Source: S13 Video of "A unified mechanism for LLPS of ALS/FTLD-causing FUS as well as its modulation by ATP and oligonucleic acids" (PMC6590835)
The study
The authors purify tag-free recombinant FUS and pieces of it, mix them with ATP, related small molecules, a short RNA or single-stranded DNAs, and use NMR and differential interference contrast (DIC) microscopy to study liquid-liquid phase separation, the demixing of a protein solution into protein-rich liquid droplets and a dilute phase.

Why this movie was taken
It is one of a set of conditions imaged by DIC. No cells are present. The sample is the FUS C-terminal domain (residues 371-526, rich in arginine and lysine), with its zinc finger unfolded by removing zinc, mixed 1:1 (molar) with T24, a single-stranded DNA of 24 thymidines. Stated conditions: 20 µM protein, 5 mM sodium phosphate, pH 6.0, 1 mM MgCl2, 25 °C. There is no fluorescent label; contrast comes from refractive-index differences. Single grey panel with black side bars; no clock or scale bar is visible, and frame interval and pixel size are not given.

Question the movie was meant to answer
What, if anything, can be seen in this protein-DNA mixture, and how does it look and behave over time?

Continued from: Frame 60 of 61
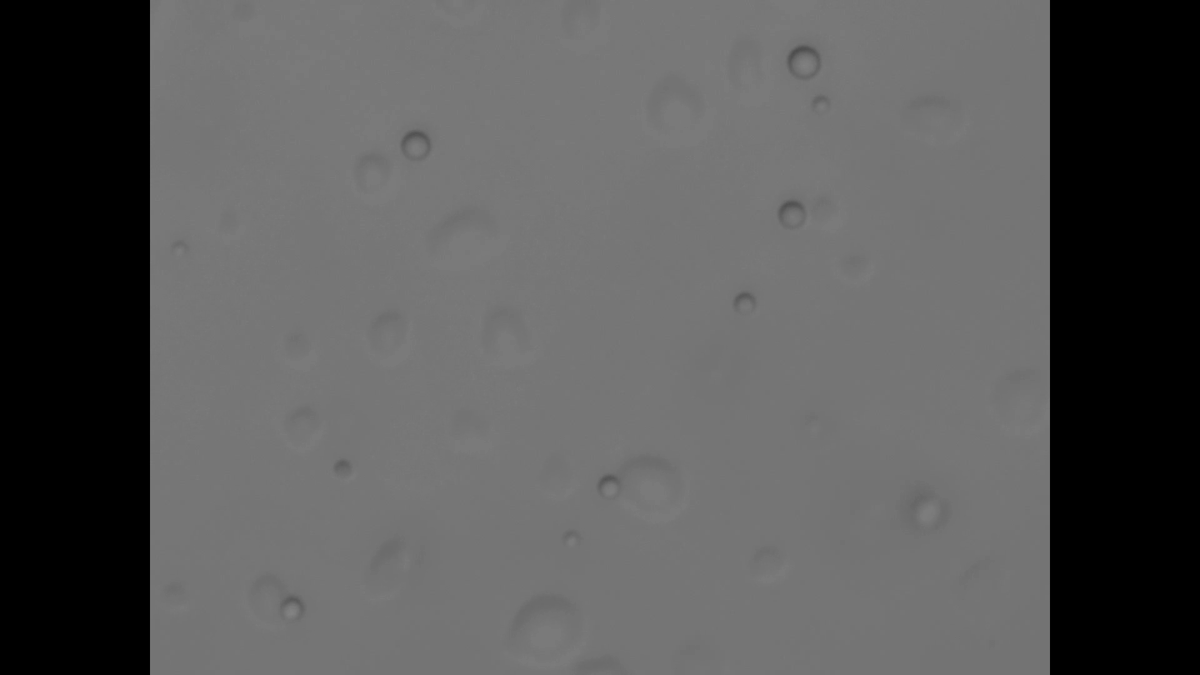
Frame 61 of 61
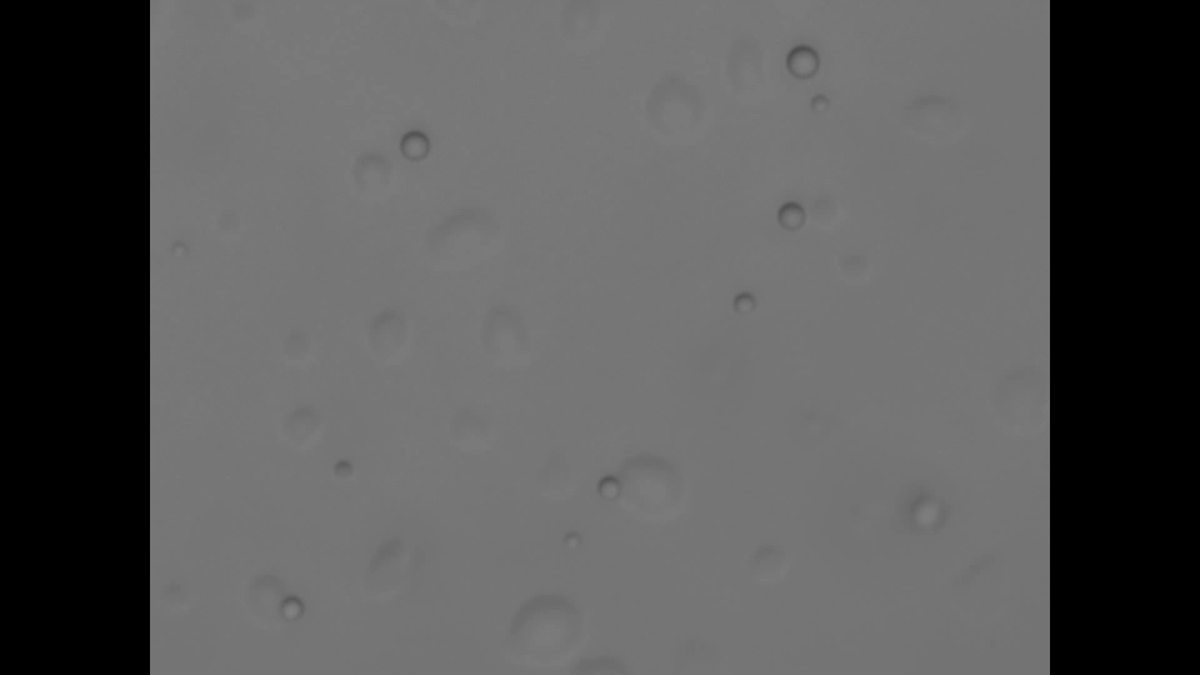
The condensate does not visibly change in this last step: no droplet fuses, wets the glass, grows or dissolves. The free spheres shift only slightly, and the two beside wetted patches stay unmerged. Some patches look a little fainter while keeping their place and approximate outline, a change too small to read as thinning or loss of material.

Fluidity was shown directly only by the early fusion, the slow rounding of the fused patch and the wetting, all over by about frame 31. Since then the spheres have moved as whole bodies, which reports on the surrounding dilute phase rather than the droplet interior. They are probably still fluid, and their roundness fits that. Gradual stiffening cannot be excluded without a late fusion or wetting event, though droplets of other FUS constructs matured over days to months (PMC11288893), and this domain alone formed no amyloid even on prolonged incubation (PMC11346406).

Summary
The FUS C-terminal domain, its zinc finger unfolded, and T24 had already demixed into protein-rich droplets and a dilute phase by frame 1, so the movie does not show droplet formation. Multivalent contacts between the positively charged, RGG-rich chain and the DNA's phosphates and bases probably hold the droplets together; a review of NMR work reports that ssDNAs including T24 act on this domain's arginines and lysines (PMC11346406). DIC cannot show this.

The condensate flowed early. One sphere wetted the glass by frame 7, then merged with its larger neighbour by about frames 10-11. The merged body rounded slowly, from about 2.2 times as long as wide to about 1.9 by frame 31, then changed little, probably because its edge adheres to the glass. A second sphere began spreading at frame 20 and had largely stopped by about frame 27.

After that, no wetting or fusion was seen. The remaining free spheres wandered independently, the smallest taking the largest steps, consistent with Brownian motion, and kept their sizes, while the surface patches kept their places and approximate outlines. Their altered contrast from about frame 49 fits focus drift. The dispersion is therefore metastable, coarsening only through rare contacts. Real elapsed times are unknown, and the first frame step probably covers more time than the others.

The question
The movie clearly shows droplets: smooth, round bodies with sharp refractive-index boundaries in every frame shown, alongside paler patches that are probably condensate spread on the glass. Their behaviour is answered partly. Wetting (frames 7 and 20-27), one fusion (nearly complete by frames 10-11) and slow rounding of the fused patch support a liquid phase early on, and steady sphere sizes from frame 1 to 61 show no detectable growth or dissolution. Late fluidity goes untested. A folded zinc finger appears unnecessary for condensation, provided the finger is unfolded as stated; the companion movie of the folded-finger domain with T24 also shows round droplets. This movie alone cannot show that T24 is required, whether unfolding alters droplet formation, or what the droplets contain. Elsewhere, the domain alone is reported not to phase separate until ATP, RNA or ssDNA such as T24 is added (PMC11346406).

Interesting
1. Two spheres beside patches, one next to the large patch and one next to a lower patch, slide along the patch edges yet remain unmerged to frame 61. Dilute-phase films, surface charge or different heights could separate them. I am confident they do not merge, but unsure why. Confocal z-stacks of labelled protein, salt titration and optical-tweezer contacts could separate these explanations.

2. Droplets wet the glass after a variable delay, and many patches keep irregular outlines. Wetting is likely, and is common for condensates because of their ultralow surface tension (PMC10586374); edge pinning and attraction between the positively charged chains and glass are less certain. Comparing PEG-passivated, negatively and positively charged surfaces, with side-view contact angles, would test this. It matters because wetting removes droplets from suspension.

3. Clear flow is seen only to about frame 31. Stiffening is possible, since other FUS condensates age (PMC11288893), but chance is equally plausible with three events, and the halt of the fused patch could be adhesion. FRAP and forced fusion at different ages, with a calibrated clock and a range of protein:DNA ratios, would decide.

